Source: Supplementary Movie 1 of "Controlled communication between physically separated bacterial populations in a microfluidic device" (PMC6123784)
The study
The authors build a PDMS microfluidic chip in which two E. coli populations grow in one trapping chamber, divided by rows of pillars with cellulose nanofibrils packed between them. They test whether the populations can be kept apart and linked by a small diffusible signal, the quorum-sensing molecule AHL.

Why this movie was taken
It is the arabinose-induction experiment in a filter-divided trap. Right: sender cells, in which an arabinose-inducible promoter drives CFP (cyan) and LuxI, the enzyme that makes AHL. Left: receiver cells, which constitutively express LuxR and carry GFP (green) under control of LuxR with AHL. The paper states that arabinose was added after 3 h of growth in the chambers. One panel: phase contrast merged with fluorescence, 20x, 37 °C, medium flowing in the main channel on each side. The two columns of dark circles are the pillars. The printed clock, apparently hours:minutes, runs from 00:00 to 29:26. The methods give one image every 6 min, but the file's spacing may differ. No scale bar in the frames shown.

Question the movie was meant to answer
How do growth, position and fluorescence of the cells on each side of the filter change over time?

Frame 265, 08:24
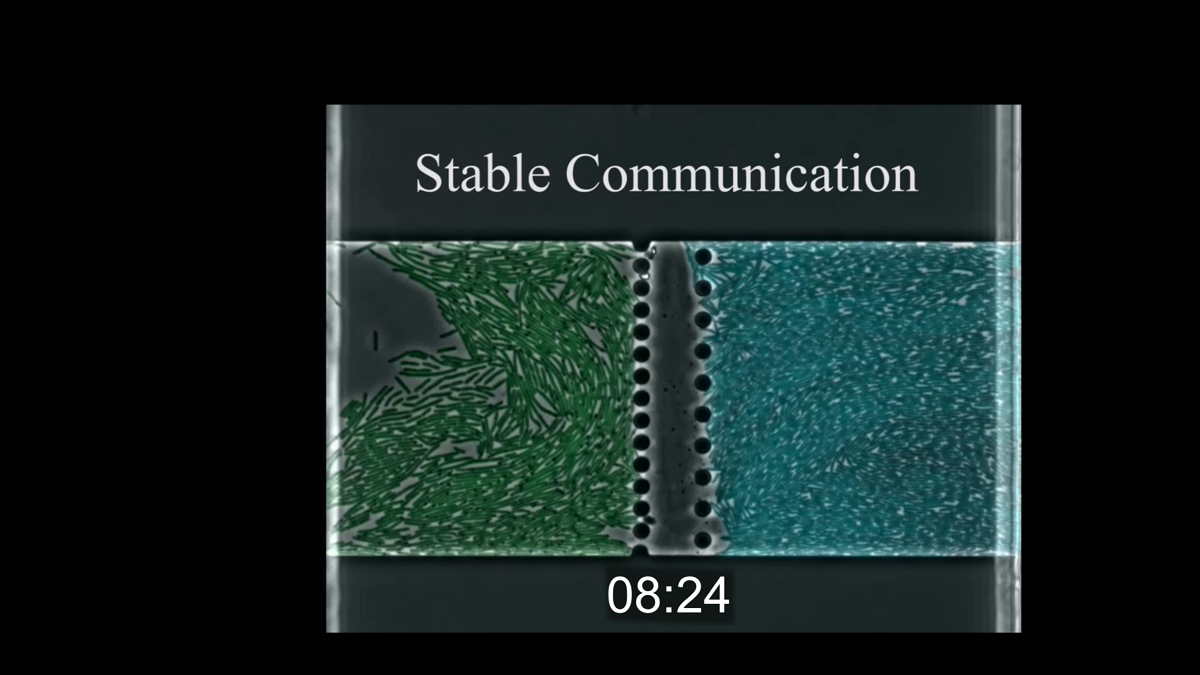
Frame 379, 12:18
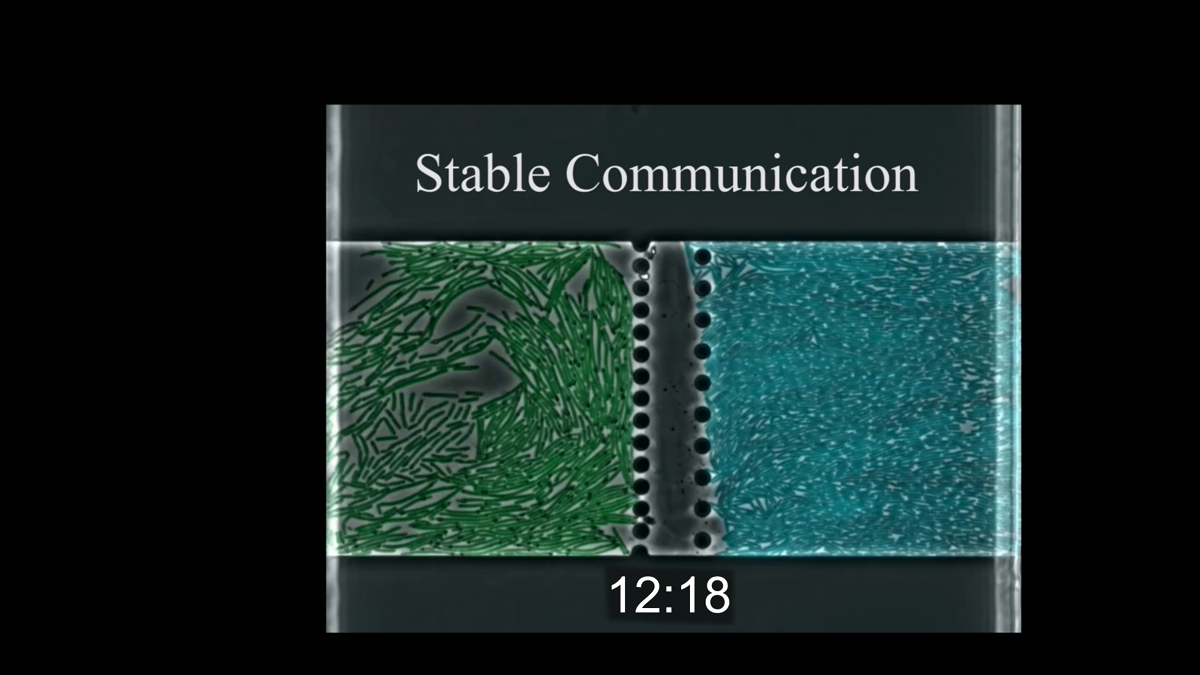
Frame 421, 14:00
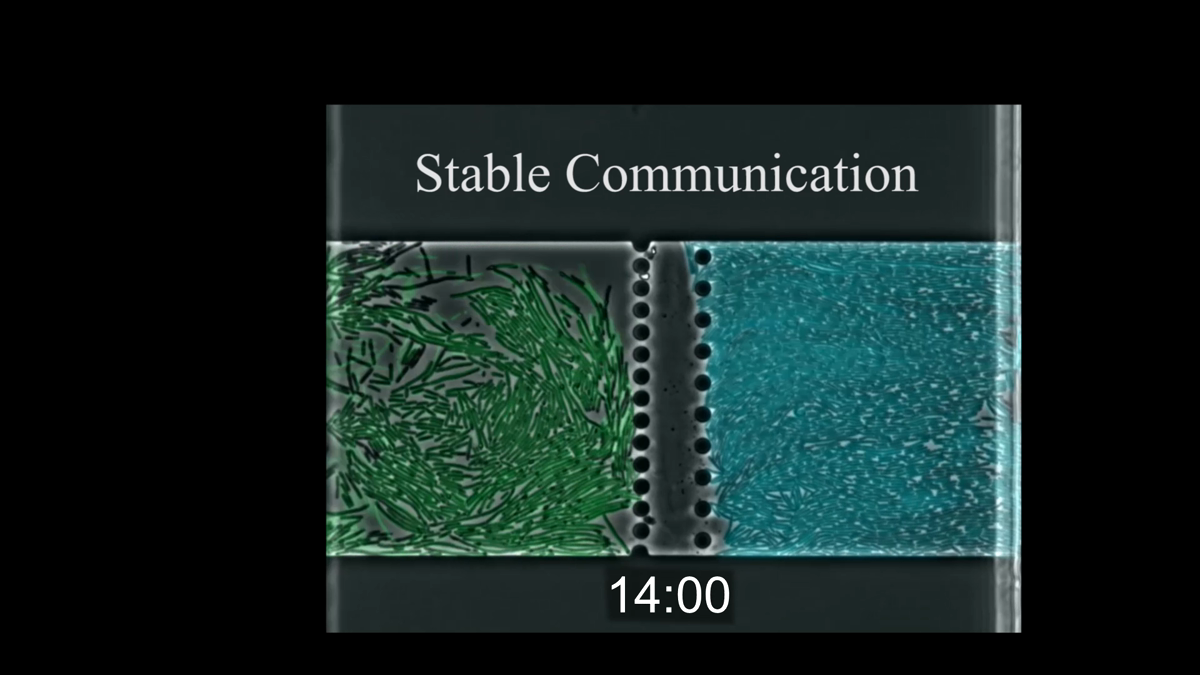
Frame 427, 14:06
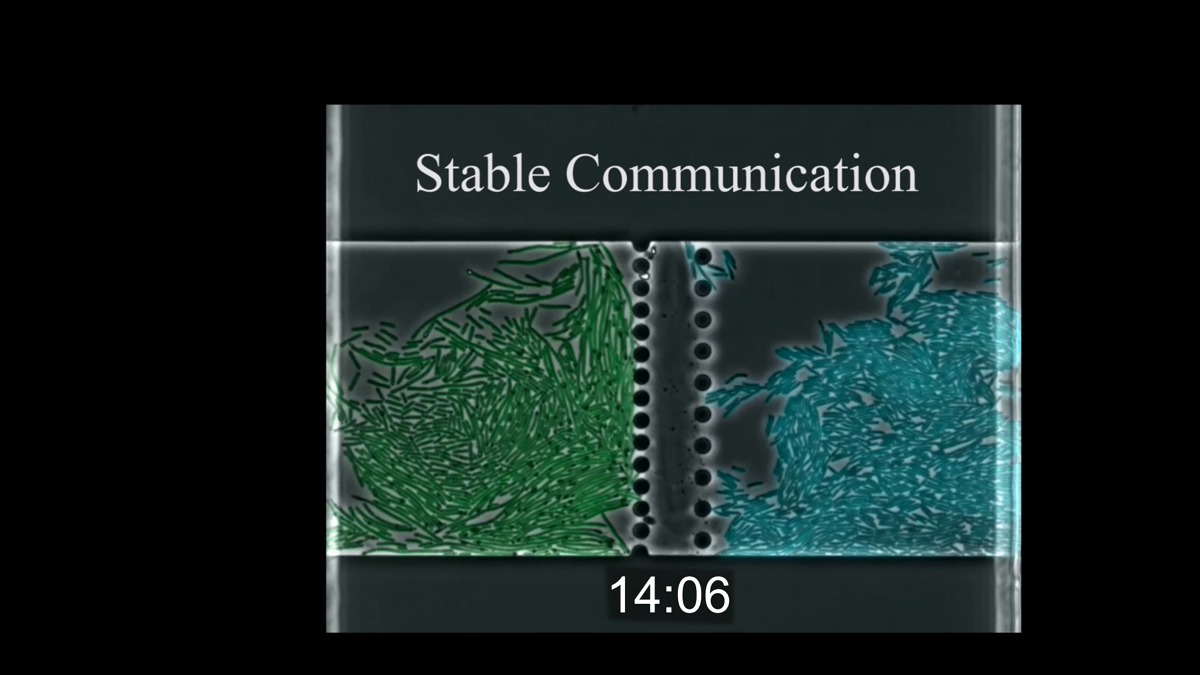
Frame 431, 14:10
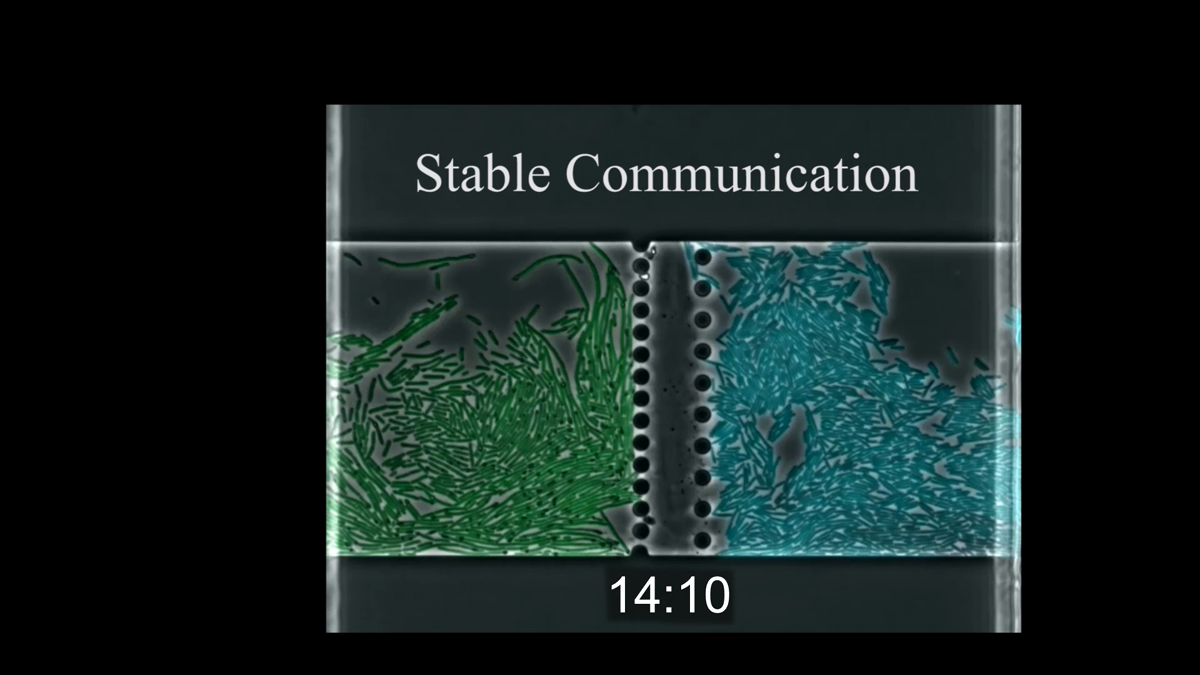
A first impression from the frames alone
Within the receivers, GFP-bright cells are long and GFP-poor cells are short. The receiver core holds many short, dim rods that abruptly meet longer, brighter rods sharing the same chamber, medium and approximate distance from the filter. This ties response level to cell length inside one population. Possible causes are reporter or LuxR burden delaying division, longer cells diluting GFP more slowly, or a low-expressing lineage that divides normally. Sparse packing exaggerates the dimness, and the core later looks greener, so the link is suggestive only.

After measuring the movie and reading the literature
Dim bacteria look sparse, not shorter
In a patch of signal-receiving bacteria that looks dimmer than its surroundings, 132 of 252 matched measurements were shorter than an equally crowded partner, which is close to chance, and most of the dimness goes with loose packing.

The first reader saw short, dim receivers in a loose core meeting longer, brighter receivers, and tied signal response to cell length. Division timing, lineages and a no-signal control could not be tested here, so cause stays open.

The dim core is visible from about frame 291 to 385. Its cells read 23-29 green units, the rest 31-36. Much of that is packing. Matched in bins, the core was lower in 8 of 8 frames by roughly 10-24%. Matched one-to-one, it was dimmer in 154 of 252 pairs, median ratio 0.94, and not dimmer in two frames. A small regional difference therefore remains.

The length half fails. The core cell was shorter in 132 of 252 matched pairs, median ratio 0.97. Among lone cells in the window, 49 long ones read 24.0 and 50 short ones 24.7. Over 1,354 measurements raw length and GFP are unrelated (rho -0.09), whereas GFP follows packing at 0.60-0.73.

Some results lean the other way. Corrected for packing and position, the relation is positive in 8 of 8 frames at 0.08-0.27, and the longer of two near cells is brighter in 58% of 301 pairs, by a median 3%. With stricter cell selection the sign becomes inconsistent and the samples too small. Later frames give -0.09 to +0.16. Planted length-dependent GFP would have returned 0.75-0.92, assuming the traced lengths are right; they were not hand-checked. A strong link is excluded under that assumption; a faint one is not.

Packing with blurred neighbour glow is the best account of most of the dimness, but a uniform-GFP model explains only 33-53% of variance. The remainder may reflect growth streams from the filter, untested; the filter gradient is weak in this window and clear only late. Other traps of the paper show swirls with duller centres (Supplementary Fig. 4b).

Movie 2 could not be measured; its 3 lone elongated bright streaks are anecdotal. The paper plots only trap means, and induced receivers grow in bulk nearly as uninduced ones. Heterogeneous receiver induction is known (PMC4726700), as are filaments and non-producers (PMC4985164). Nothing new is left established.

Each image is held for about three frames. The printed clock fits seconds:frames at 30 per second, so the digits after the colon are probably not minutes (inference).

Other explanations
1) Weak real positive link between length and GFP (about 12%). For: partial positive in 8 of 8 frames; 58% of 301 pairs. Against: about 3% GFP for a 2.1-fold length difference; lone long and short cells equal, 49 against 50; partials at frames 427-659 run -0.09 to +0.16; stricter cells lose consistency. Frame 265, before the window, gives +0.32 and frame 275 -0.12.
2) Burden from GFP or LuxR delays division (about 3%). No division data. Against: bulk OD of induced receivers is only slightly below uninduced and the authors report no effect (Supplementary Fig. 5a); OD does not measure length.
3) A low-expressing, normally dividing lineage in the core (about 4%). For: 154 of 252 dimmer. Against: not shorter; lineages untested.
4) Longer cells dilute GFP more slowly (about 1%): untested.
5) Display alone: colour blur and overlay can create most of the contrast, but 154 of 252 remaining dimmer argues against it as the whole cause (counted within the 80% as a contributor). Phase and fluorescence are out of step at frames 421-425, outside the window.

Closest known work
PMC4726700 (passages opened) is nearest: AHL receivers in microfluidic traps show heterogeneous induction and subpopulations. Same: receiver GFP varies within one trap. Differs: 100x, defined AHL, tracked lineages; search for cell length, filament or elongation gave no match.
PMC4985164 (opened in part): rare filamentous cells, high producers among low producers, and overgrowth of slowly dividing producers by non-producers in E. coli expression systems. Differs: no quorum signal; this movie does not show those links.
PMC6123784 (source): whole-trap means.
Left as new: nothing established.

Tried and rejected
Ridge threshold merged cells; replaced by oriented line tracing. Dense bands fragment, so only cells with visible tips and flanks kept. G minus B gave the same sign as G minus R. Uniform-GFP fit left a dim core, so 'packing only' was rejected as the full account. Bin matching left the core slightly sparser in 7 of 8 frames, so one-to-one matching was added. Frames 427-501 tried as a natural positive case: small groups, mixed signs, so the planted simulation serves as the positive control. One script failed on syntax. The first version overstated the residual core gap.

